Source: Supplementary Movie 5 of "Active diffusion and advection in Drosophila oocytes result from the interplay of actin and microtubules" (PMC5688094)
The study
The authors image living Drosophila oocytes at mid-oogenesis (stage 9) and use image analysis (differential dynamic microscopy and particle image velocimetry) to measure directed and random motion of cytoplasmic components, after genetic or drug changes to the cytoskeleton.

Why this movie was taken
It compares unlabelled vesicles in four conditions. All panels are transmitted-light DIC images in greyscale, with no fluorescent marker shown. Left to right: control; nos>SpireB (the actin nucleator SpireB over-expressed in the germline with nanos-Gal4); spire mutant (lacks the cytoplasmic F-actin mesh); spire mutant + colchicine (a drug that depolymerises microtubules, so both the mesh and microtubules are missing). The exact control genotype is not stated. For this figure the methods describe colchicine treatment of dissected egg chambers for 5 min. One frame about every 1.3 s; the printed clock runs from 0.0 to 643.7 s; playback about 80x real speed. No scale bar is visible, and structures are not labelled.

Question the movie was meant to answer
How does vesicle motion in the oocyte compare between these four conditions?

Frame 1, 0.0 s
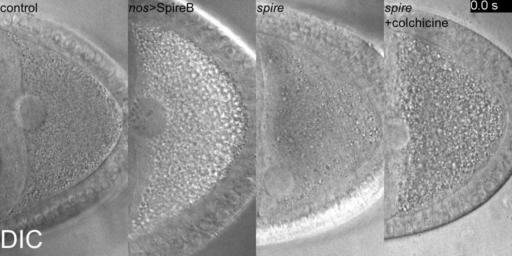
Each panel shows the posterior part of a stage 9 egg chamber: a large oocyte wrapped in columnar follicle cells, with the nurse cells lying toward the anterior. The smooth disc near the oocyte's anterior margin is probably its nucleus. DIC contrast comes from refractive vesicles, probably including yolk granules, so the cytoskeleton itself is invisible and must be inferred from how its cargo moves.

From other work, kinesin-1 walking along microtubules drags cytoplasm and drives slow streaming at this stage, while a cytoplasmic actin mesh built by Spire and Cappuccino restrains it; without the mesh, streaming becomes fast and premature. The mesh may also stir vesicles actively. The experiment separates these contributions by adding excess SpireB, removing the mesh, or removing both mesh and microtubules.

At this first moment the control oocyte holds fine, evenly packed granules, and the SpireB oocyte coarser, crowded ones, especially toward the posterior. The spire oocyte has sparser vesicles scattered around a hazier anterior-central region, perhaps sorted by earlier flow, whereas the colchicine-treated one is filled throughout with distinct vesicles. Age and focal plane could also explain these differences, and one still frame cannot reveal motion, so the activity of each cytoskeleton remains to be seen.

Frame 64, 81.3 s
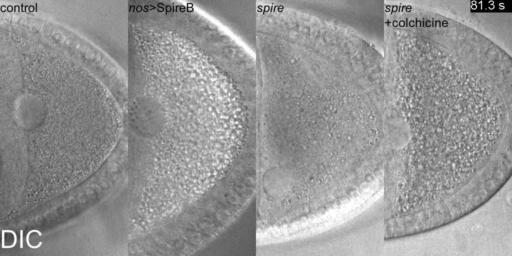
The spire oocyte, with microtubules but no actin mesh, streams as one coherent current. Vesicles leave the anterior centre and the cytoplasm beside the nucleus, travel posteriorly, bend across the long axis in the posterior half and head back anteriorly along the flank opposite the nucleus. The stream typically moves one nuclear diameter in about 110 s, and its fastest part in about 75 s, while vesicles at the posterior pole hardly advance. This fits kinesin-driven flow released from the mesh's restraint, as reported for mutants without the mesh (PMC2034408).

The control also flows, but roughly ten times more slowly: its fine granules creep from the central cytoplasm toward the nucleus, and the posterior third is almost still. Slow, disorderly "seething" is normal at this stage and also needs kinesin (PMC2034408).

The SpireB oocyte shows no directed current, although individual vesicles change neighbours, as expected if excess mesh resists flow. With colchicine added, the spire vesicles are almost frozen in their arrangement. That supports microtubules as the source of the current, and it suggests that thermal motion alone moves these vesicles very little.

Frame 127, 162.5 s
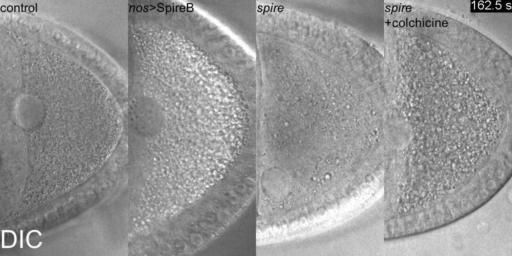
The spire oocyte keeps the same current, only slightly slower than before. A large refractile vesicle posterior of the nucleus rides this stream posteriorly and inward, covering about half a nuclear diameter in the last 45 s, with smaller vesicles trailing behind it. Farther along, the stream still crosses the long axis and turns anteriorly on the opposite flank, whereas vesicles by the posterior pole and beneath the lateral cortex barely move. A fast interior beside slow margins would fit cytoplasm dragged by motors through a fluid that sticks to its boundaries, though the microtubules responsible cannot be seen.

The control oocyte goes on creeping slowly toward its nucleus from the central cytoplasm, in much the same pattern as before, so even with a normal mesh some transport gets through.

In the SpireB oocyte the crowded belt stays in place while individual vesicles reshuffle, so excess mesh seems to block transport but not jostling. The colchicine-treated vesicles keep nearly the whole of their arrangement over the same 81 s. Since they move so much less, the SpireB jostling is probably active rather than purely thermal.

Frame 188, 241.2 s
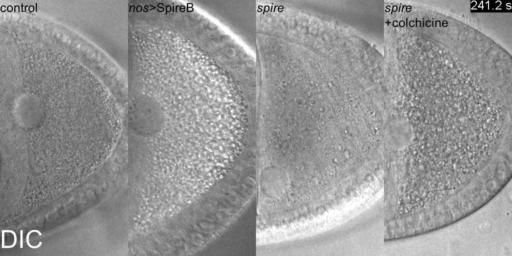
Streaming in the spire oocyte persists along the same path, now slower than at the start. The large refractile vesicle moves posteriorly and inward with the stream, about three quarters of a nuclear diameter in roughly 50 s, and is lost from view after about 215 s. The current probably carried it out of the focal plane, which would make the flow three-dimensional, but a focus change could do the same. The nucleus lies outside the fast stream at the anterior margin, which may shelter it.

The control oocyte still sends granules from its central cytoplasm toward the nucleus, a little faster than before beside it, while its posterior third stays almost still. That contrast would fit the denser microtubules known near the anterior at this stage.

In the SpireB oocyte, vesicles go on rearranging inside a belt that does not travel. The colchicine-treated vesicles keep their arrangement almost entirely, so the loss of streaming after microtubule removal is sustained.

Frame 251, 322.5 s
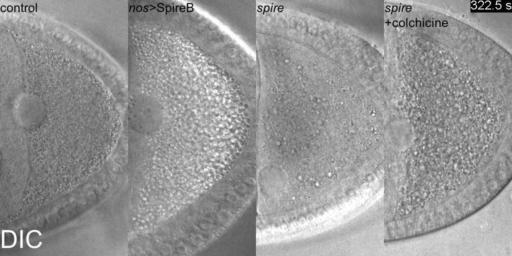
The spire current continues along its established path and keeps feeding new vesicles into it. By 322.5 s, bright vesicles are strung along the stream posterior of the nucleus, and the hazy anterior-central zone holds more distinct ones. Flow could have brought them in from other depths, as expected if microtubule motors drive a three-dimensional current, although a small focus shift may contribute. The nucleus has crept slightly anteriorly together with the anterior margin, so it probably remains attached there without the mesh.

The control's slow flow is changing course: instead of running into the nucleus, granules now veer past its posterior side toward one lateral cortex. A wandering pattern is what seething by loosely ordered microtubules would give, whereas the spire stream holds its direction.

The SpireB oocyte again rearranges locally without net flow. The colchicine-treated vesicles remain almost fixed, apart from a slow deformation that also shifts the follicle cells and therefore is not streaming.

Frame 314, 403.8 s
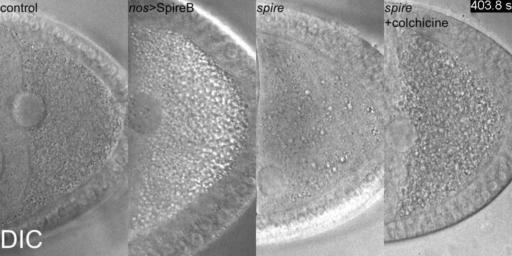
The bright vesicles in the spire oocyte make the current easy to see: the string posterior of the nucleus advances together posteriorly and inward, covering about two thirds of a nuclear diameter in 80 s. This repeats the path of the earlier large vesicle, so one persistent stream carries both, probably cytoplasm dragged by kinesin on microtubules. Beyond them the stream still crosses the long axis and turns anteriorly along the far flank. A vesicle cluster near the posterior cortex barely moves meanwhile, which would fit a sluggish zone or cortical tethering.

The control's slow flow has split. On one side of the nucleus granules move toward one lateral cortex, and on the other side toward the opposite cortex, locally at up to about a third of the fastest spire speed. The control mesh therefore slows and disorders transport rather than stopping it.

In the SpireB oocyte, vesicles rearrange while the belt stays put. The colchicine-treated vesicles keep their arrangement, again supporting a microtubule requirement for the spire current.

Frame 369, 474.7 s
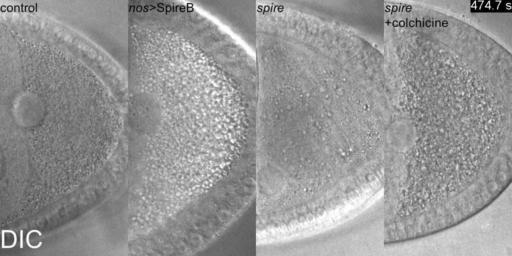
The spire oocyte keeps streaming, more slowly than at the start. The bright vesicle group, now more than one nuclear diameter posterior of the nucleus, creeps farther posteriorly and inward by well under one nuclear diameter in 71 s while its members change spacing. The cytoplasm nearer the long axis flows faster than the group, so the current shears it rather than carrying it as a block. Vesicles near the posterior cortex shift only slightly, again suggesting a sluggish zone there.

The control's granules still stream slowly outward from behind the nucleus toward both lateral cortices, and the posterior third remains nearly still. Its current therefore keeps one pattern for a minute or more before drifting into another, which would fit microtubules that are gradually rearranging.

In the SpireB oocyte, local patches of the belt stay recognisable while nearby vesicles reshuffle, so agitation continues without net flow. The colchicine-treated vesicles again keep almost all of their arrangement.

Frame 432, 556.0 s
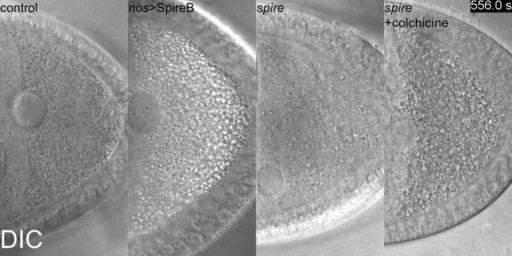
The current in the spire oocyte turns inward as it carries vesicles through the posterior half. The bright group moves more toward the long axis than toward the posterior pole, covering about two thirds of a nuclear diameter in 81 s and loosening as it goes. It is following the bend seen from the start, where the stream crosses the long axis and then heads anteriorly along the flank opposite the nucleus. The anterior-central part of the stream has now largely slowed, although the crossing part keeps its pace. A dark vesicle near the posterior cortex barely shifts, consistent with a current that curves away from a sluggish posterior zone.

The control's flow beside the nucleus has turned round: granules that earlier crept toward the nucleus now move posteriorly away from it on one side, and toward the lateral cortex on the other. Its slow transport is directed at any moment but not fixed in direction.

In the SpireB oocyte, vesicles keep changing neighbours while the belt stays put. The colchicine-treated vesicles hardly rearrange.

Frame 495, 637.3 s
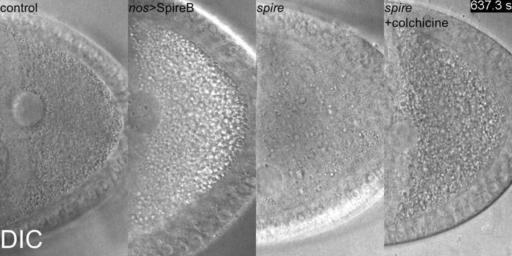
The spire oocyte is still streaming at the end, along the path it has held for over ten minutes but about a third more slowly than at the start. Its vesicles cross the long axis and drift anteriorly along the flank opposite the nucleus; a typical one now needs nearly three minutes to cover a nuclear diameter. The leg that would close this loop is not seen, so the flow probably returns at another depth. Slowing could reflect altered microtubule drive or declining health of the dissected chamber. A dark vesicle at the nuclear margin holds its place from about 570 s, so it is probably attached there or lies in slow cytoplasm. The nucleus has crept anteriorly by about a third of its diameter in all, together with the anterior margin.

The control's slow flow now runs posteriorly away from the nucleus and curves toward one lateral cortex, largely the reverse of its first minutes. The SpireB oocyte shows agitation without net transport, and the colchicine-treated vesicles remain almost fixed. Together, the panels support microtubules as the driver of the current and the mesh as its restraint.

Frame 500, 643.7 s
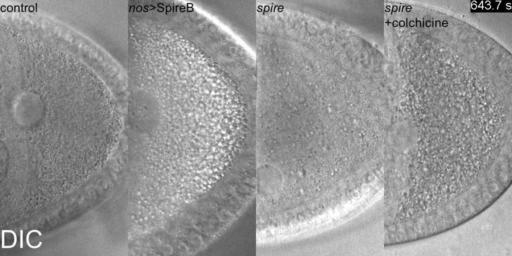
The four oocytes end the recording as before, because 6.4 s is too short for even the spire current to carry vesicles far. In the spire oocyte the brighter vesicles posterior of the nucleus can be matched from one moment to the next and shift by only a few hundredths of a nuclear diameter, still toward the flank opposite the nucleus. The dark vesicle at the nuclear margin again keeps its place.

The control's granules move more slowly still. In the SpireB oocyte the peripheral vesicles flicker in place, without net travel, and the colchicine-treated vesicles hardly move at all. The dark line that briefly appears crosses two separate panels, so it is not a cellular filament. The proposed roles of microtubules as driver and mesh as restraint are supported by these differences in motion but not directly seen.

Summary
A stage 9 oocyte moves its cytoplasm with two coupled systems. From other work, kinesin-1 on microtubules drives flow, and the Spire/Cappuccino actin mesh restrains it (PMC2034408); the mesh may also stir vesicles. Neither filament system is visible here, so their roles are inferred from refractive vesicles.

The spire oocyte, lacking the mesh, streamed throughout. Its current ran posteriorly from the anterior centre and from beside the nucleus, crossed the long axis, and turned anteriorly along the opposite flank. It kept this path but slowed by about a third, from roughly 110 s to 170 s per nuclear diameter. A large vesicle (about 120 to 215 s) and then a bright group (about 322 to 556 s) rode the same stream. Vesicles near the posterior cortex barely moved.

The control flowed roughly ten times more slowly, mostly in its anterior and central cytoplasm. Its pattern wandered: granules first crept toward the nucleus, then toward both lateral cortices, and finally posteriorly, away from the nucleus. The SpireB oocyte rearranged its vesicles without a directed current; its contents and nucleus crept anteriorly by less than a fifth of a nuclear diameter. The colchicine-treated spire oocyte was nearly frozen, apart from a slow deformation shared with its follicle cells.

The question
The four conditions rank clearly for directed motion: fast and persistent in spire, slow and wandering in the control, and essentially absent in SpireB and in spire + colchicine. This supports microtubules as the driver and the mesh as the restraint.

The movie also speaks to random motion. Over about 80 s the SpireB vesicles lose part of their arrangement, while those lacking both mesh and microtubules keep nearly all of it. Thermal motion alone, as it appears in the colchicine panel, therefore seems too weak to explain the jostling in SpireB, which is probably active. Whether the mesh itself or the remaining microtubules power it cannot be told from these panels, and in spire and the control flow mixes with jostling. Each condition is represented by one oocyte, and age, vesicle size and focus may differ.

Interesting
First, the spire nucleus stays out of the stream but is not quite still: it creeps anteriorly by about a third of its diameter, together with the anterior margin. In other work the nucleus is anchored where the anterior and lateral membranes meet (PMC5414183), so it may be moving with its anchor. I am fairly sure of the movement, but not of the cause. Imaging labelled nuclear envelope, membrane and microtubules in three dimensions, then severing nearby microtubules, would test this.

Second, vesicles near the spire posterior cortex move little while the stream turns away, which suggests a stagnant zone or cortical tethering. If real, it could help retain posterior determinants. I am fairly sure of the slow zone, but not of its function; tracer beads with volumetric velocimetry, alongside labelled *oskar* mRNA, would test it.

Third, the control current nearly reverses within ten minutes while the spire current keeps its direction. The mesh may therefore keep flow too weak to align the microtubules that drive it. My confidence in the reversal is moderate, from one oocyte, and in the explanation low. Imaging labelled microtubules with vesicles, while the mesh is removed acutely, would show whether the filaments align before or after the flow becomes steady.

